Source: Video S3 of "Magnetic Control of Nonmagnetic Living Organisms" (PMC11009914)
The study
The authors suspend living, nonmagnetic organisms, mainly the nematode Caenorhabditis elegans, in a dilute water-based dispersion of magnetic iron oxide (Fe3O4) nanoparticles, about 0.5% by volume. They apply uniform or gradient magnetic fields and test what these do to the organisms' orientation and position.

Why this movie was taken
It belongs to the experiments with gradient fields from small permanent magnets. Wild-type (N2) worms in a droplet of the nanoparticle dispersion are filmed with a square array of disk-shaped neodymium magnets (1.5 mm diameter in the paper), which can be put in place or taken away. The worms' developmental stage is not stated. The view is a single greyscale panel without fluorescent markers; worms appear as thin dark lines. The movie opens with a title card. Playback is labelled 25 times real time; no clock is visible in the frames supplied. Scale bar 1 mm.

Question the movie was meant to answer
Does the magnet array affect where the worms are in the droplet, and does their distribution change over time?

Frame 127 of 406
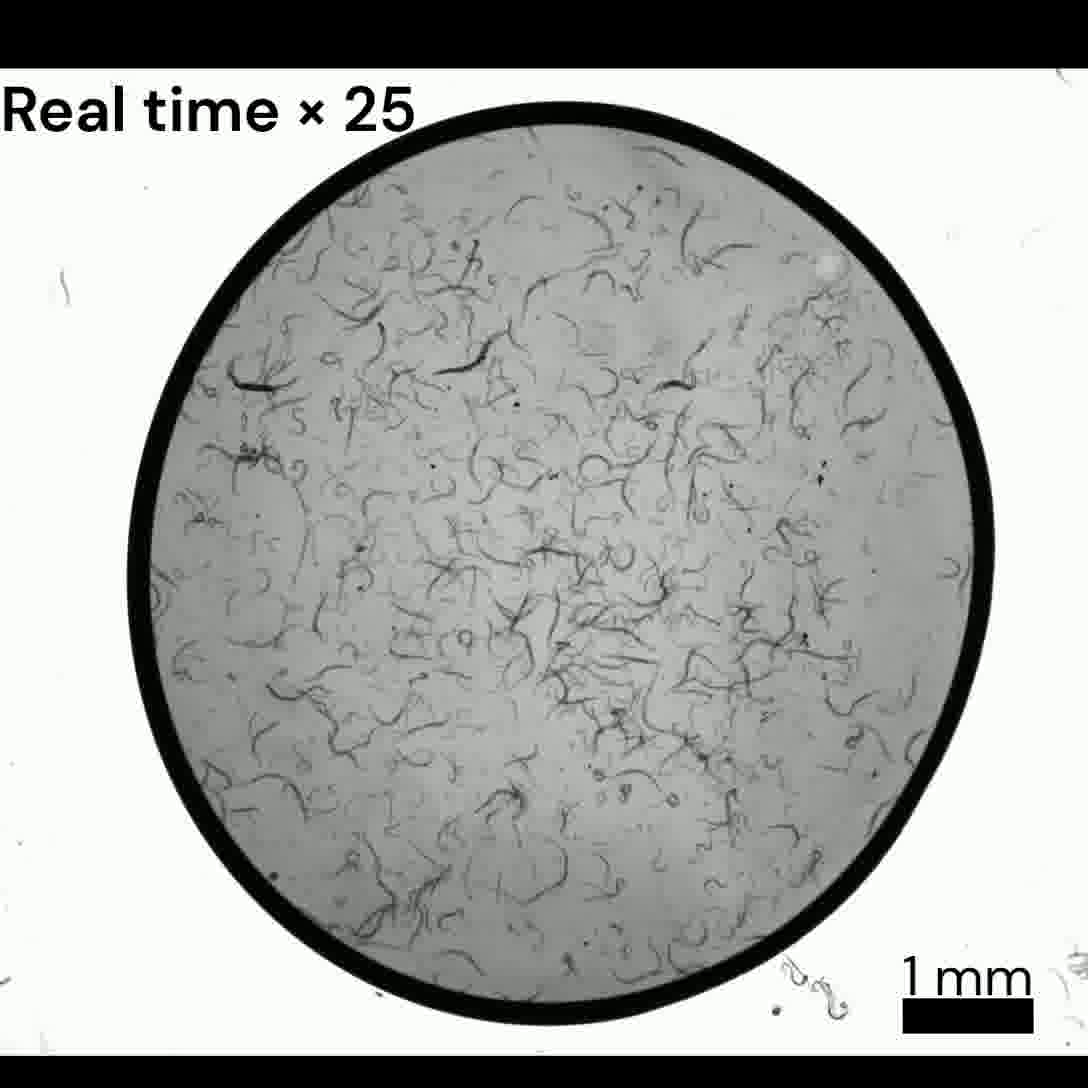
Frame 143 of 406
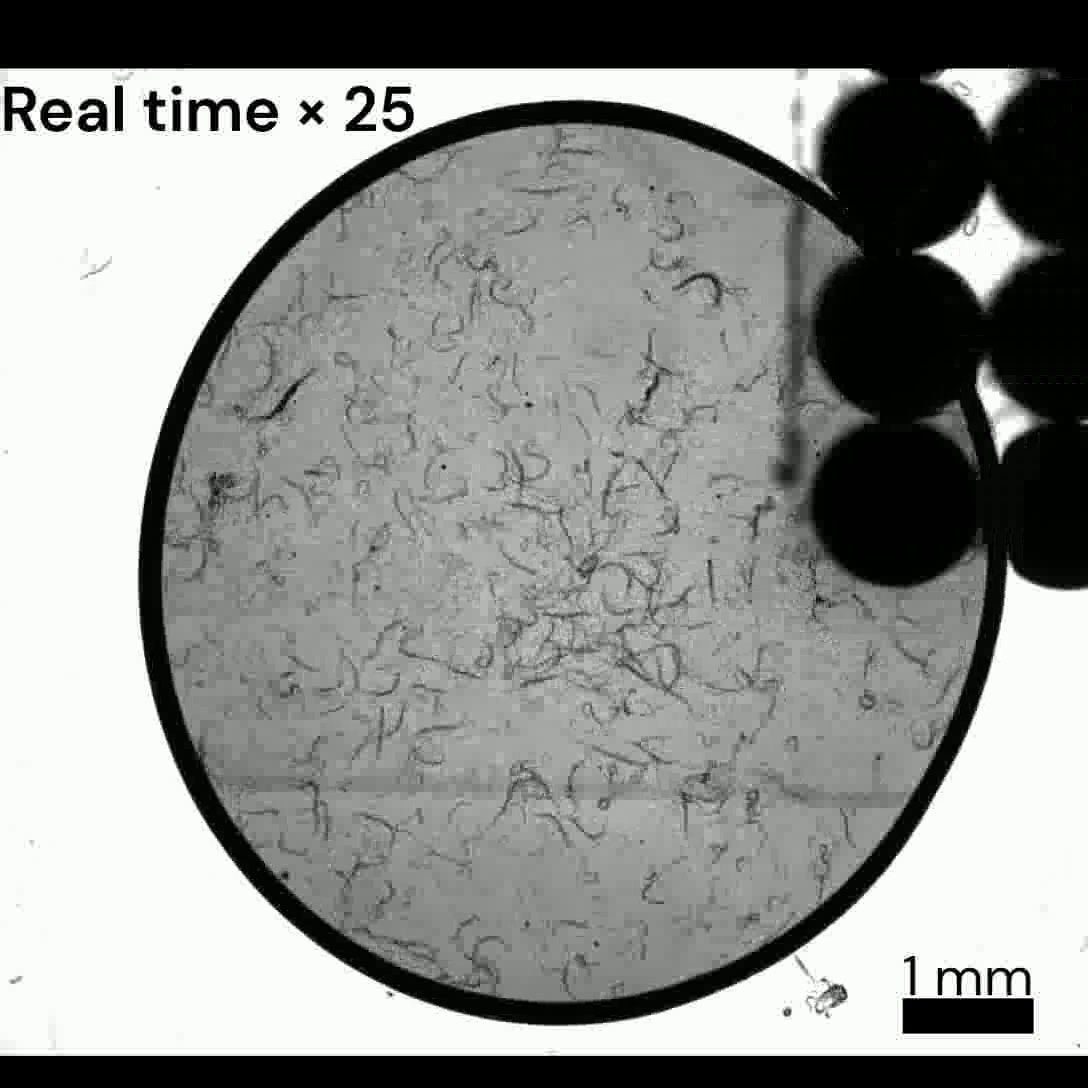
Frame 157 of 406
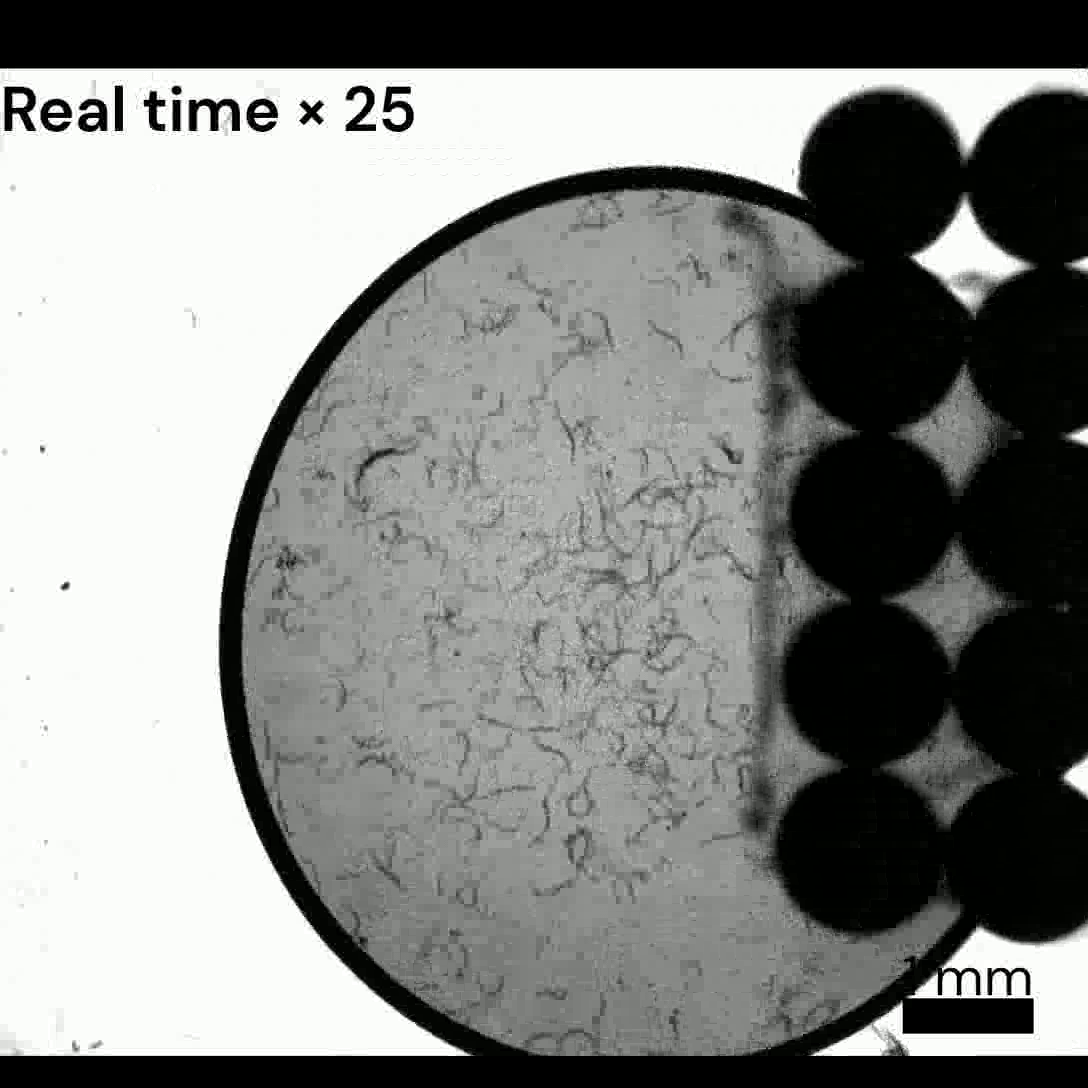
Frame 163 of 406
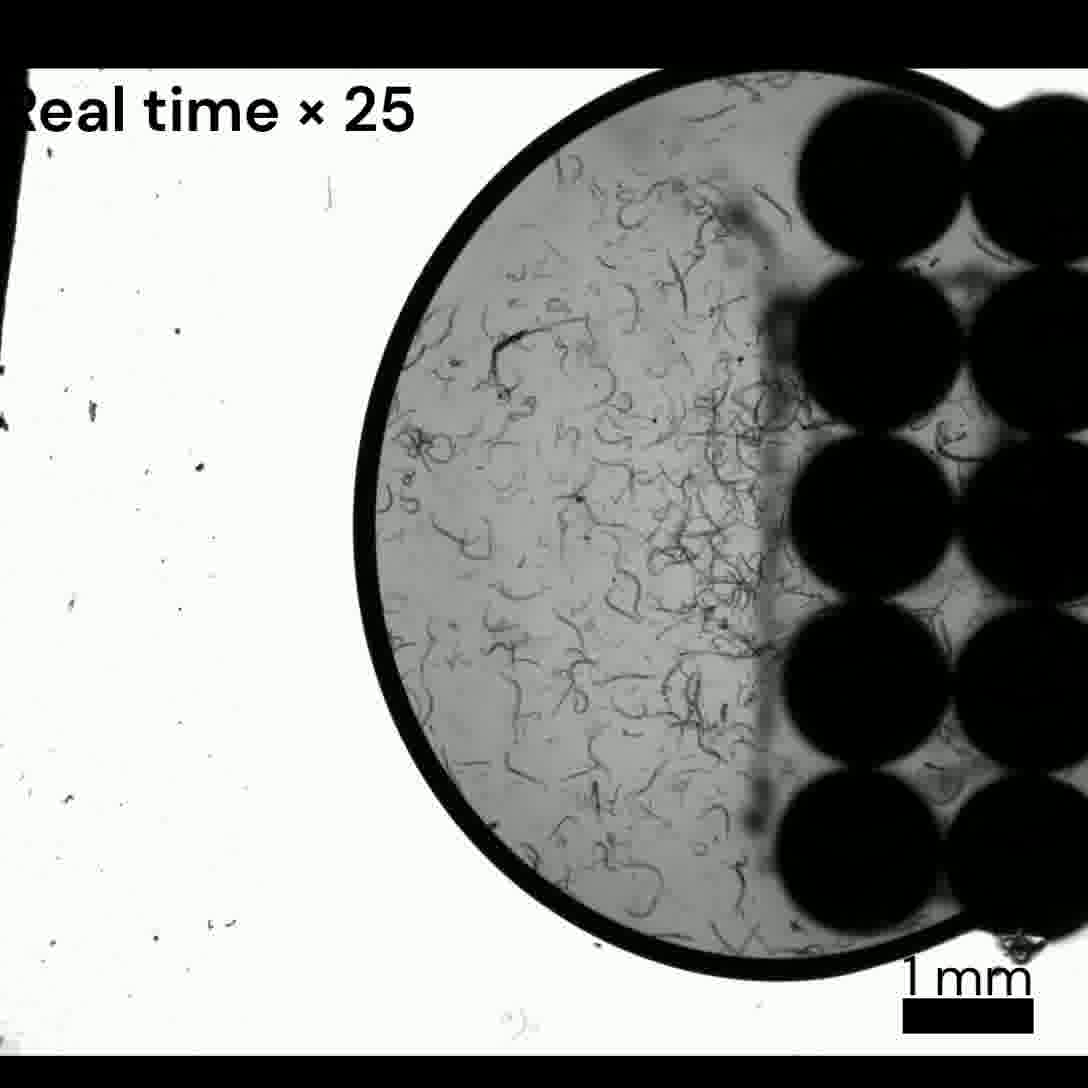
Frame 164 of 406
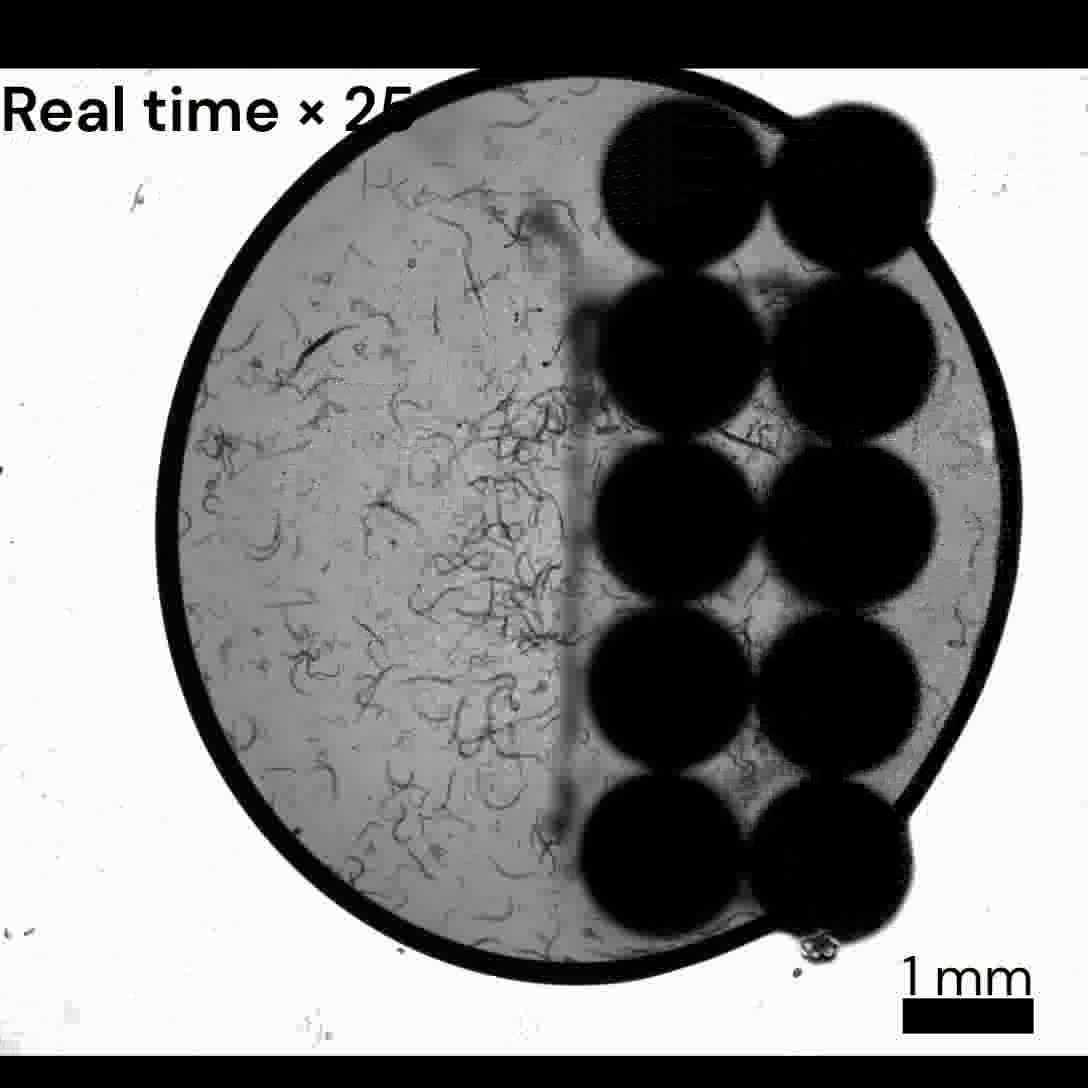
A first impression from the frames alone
A pale, passive-looking object is also displaced to the rim, a possible built-in non-behaving control. Frames: at 127-139 a pale round spot lies well inside the upper array-side rim. At 151 a bright spot lies in a gap next to the rim. From 164 to 255 a bright spot is pressed against the far rim, and from about 278 it is round again, slightly inward, and stays there. Small dark specks keep nearly the same place relative to the droplet before and after, so against them the pale object moved roughly 2 mm. Inference: if it is one bubble or oil droplet, a nonmagnetic body with no muscles or senses was displaced in the same episode as the worms. That would favour a passive magnetic push over avoidance, which the notes leave open. Continuity is not certain because the disks hide part of the path.

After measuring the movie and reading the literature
Pale, lifeless-looking object also shifts with magnets
In one droplet of magnetic fluid, one clear object showing no self-movement backed away from an arriving magnet array, was seen in a moving gap between magnets, and ended about 2 mm away at the droplet edge; whether the magnetic field itself moved it was not tested.

What is missing comes first: there is no nonmagnetic dummy array, no free inert tracer and no paralysed worm, so the cause of this movement is untested. It is one object in one droplet, and could not be tested in the three other movies opened.

A worm that leaves a magnet could be fleeing or be pushed. A pale object of about 0.2 mm that never undulates is a natural comparison. The first reader saw it change place, and measurement confirms this. Before magnets it drifts about 5 px. Dish specks give a fixed reference to frame 156, and before and after match by a small rotation and shift, above mirrored controls. When the first disk arrives, the object moves 0.23 mm almost directly away. Of seven sampled positions with the array over it, it is seen in four, each time in a gap between disks, and hidden in three. As the gap moves 0.7 mm, the object moves 0.75 mm, broadly the same way in three of three steps. It ends against the far rim, 2.0 mm displaced with magnets on and 2.3 mm at the end. After removal it stays at the rim, rounds up near frame 270 and then hardly moves.

Magnetic buoyancy is the best account, about 60-65% likely: magnetic fluid drawn to strong field pushes nonmagnetic bodies to weak field, which the paper's simulation places in the gaps. The opening step away is the strongest support.

Several results weaken it. Objects can be seen only through gaps. Its distance from the gap centre is not clearly smaller than random (p = 0.056) and does not fall steadily. In the last tracked step it follows the rim better than the gap. It is hidden at 156-163, just before a large image jump. The specks are probably glued to glass and do not report flow. Composition and lifelessness are inferred.

So the interpretation is partly supported: this object was displaced without visible swimming. It does not show that worms are moved passively. Separate work found worms indifferent to a neodymium magnet on plates.

The source attributes worm movement to this mechanism without mentioning the object or an inert control. Fig 4F seems to picture it in both panels; Fig S6 shows only worms in gaps on agar. The nearest paper opened, PMC8139950, already moves inert beads and live cells alike in ferrofluid. What is left is an accidental companion object to whole worms. Beads and paralysed worms, with a dummy array, would settle it.

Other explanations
1. Flow, droplet deformation or rim capture (about 25%). For: rim bulges; the path runs beside the rim and from 151 to 153 follows it better than the gap; object stays pressed on the rim about 25 frames after removal; specks, probably stuck to glass, cannot report flow. Against: first step is away from a magnet that attracts the fluid.
2. Mechanical push from handling the array (about 7%). For: no dummy. Against: it moves before a disk covers it.
3. Two different objects (about 10%, overlapping the others). For: hidden at 156-163 and image jump at 163/164. Against: one before, one after, similar size and brightness; 4F shows one in each panel.
4. Optical or coverslip defect (<2%). Against: 2 mm motion and shape change relative to dish specks.
5. Living, avoiding object (<2%). Against: no undulation, still at end.
6. Worms themselves avoid magnets: not excluded here. PMC9985618 found no preference or aversion to a neodymium magnet on plates.

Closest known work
Nearest: PMC8139950 (opened by passages): nonmagnetic beads and live THP-1 cells moved and stored alike on micromagnet patterns in EMG 700 ferrofluid. Same inert-and-living equivalence; micrometre scale, no worms.
PMC11009914 (opened; source): same movie and mechanism for worms; no inert object analysed.
PMC6915689 (opened by passages): review of repulsion and trapping of polystyrene beads and yeast in magnetic fluids; microchannels.
PMC10249407 (opened by passages): oil droplets repelled from and confined between magnet-induced bumps, at an air-ferrofluid surface.
PMC9985618 (opened by passages): no preference or aversion of C. elegans to a neodymium magnet; no ferrofluid.
PMC4890591 (abstract opening only): bacteria trapped in inverse ferrofluid.
Left as new: only an accidental, single-object, inert companion to whole worms in the same droplet.

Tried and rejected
Closeness to the gap centre as proof of trapping: random-point null gave p = 0.056 and visibility is selected by the gaps, so I dropped 'held in the field minimum' as shown. Translation-only registration of before to after failed; rotation solved it. First speck script crashed. Droplet-centroid fit with magnets on was spoiled by disks. Bright-blob search in Movie 4 was uninformative. Spot segmentation at 188-200 was disturbed by worms. 'Specks stayed still, so no flow' rejected: probably stuck to glass.

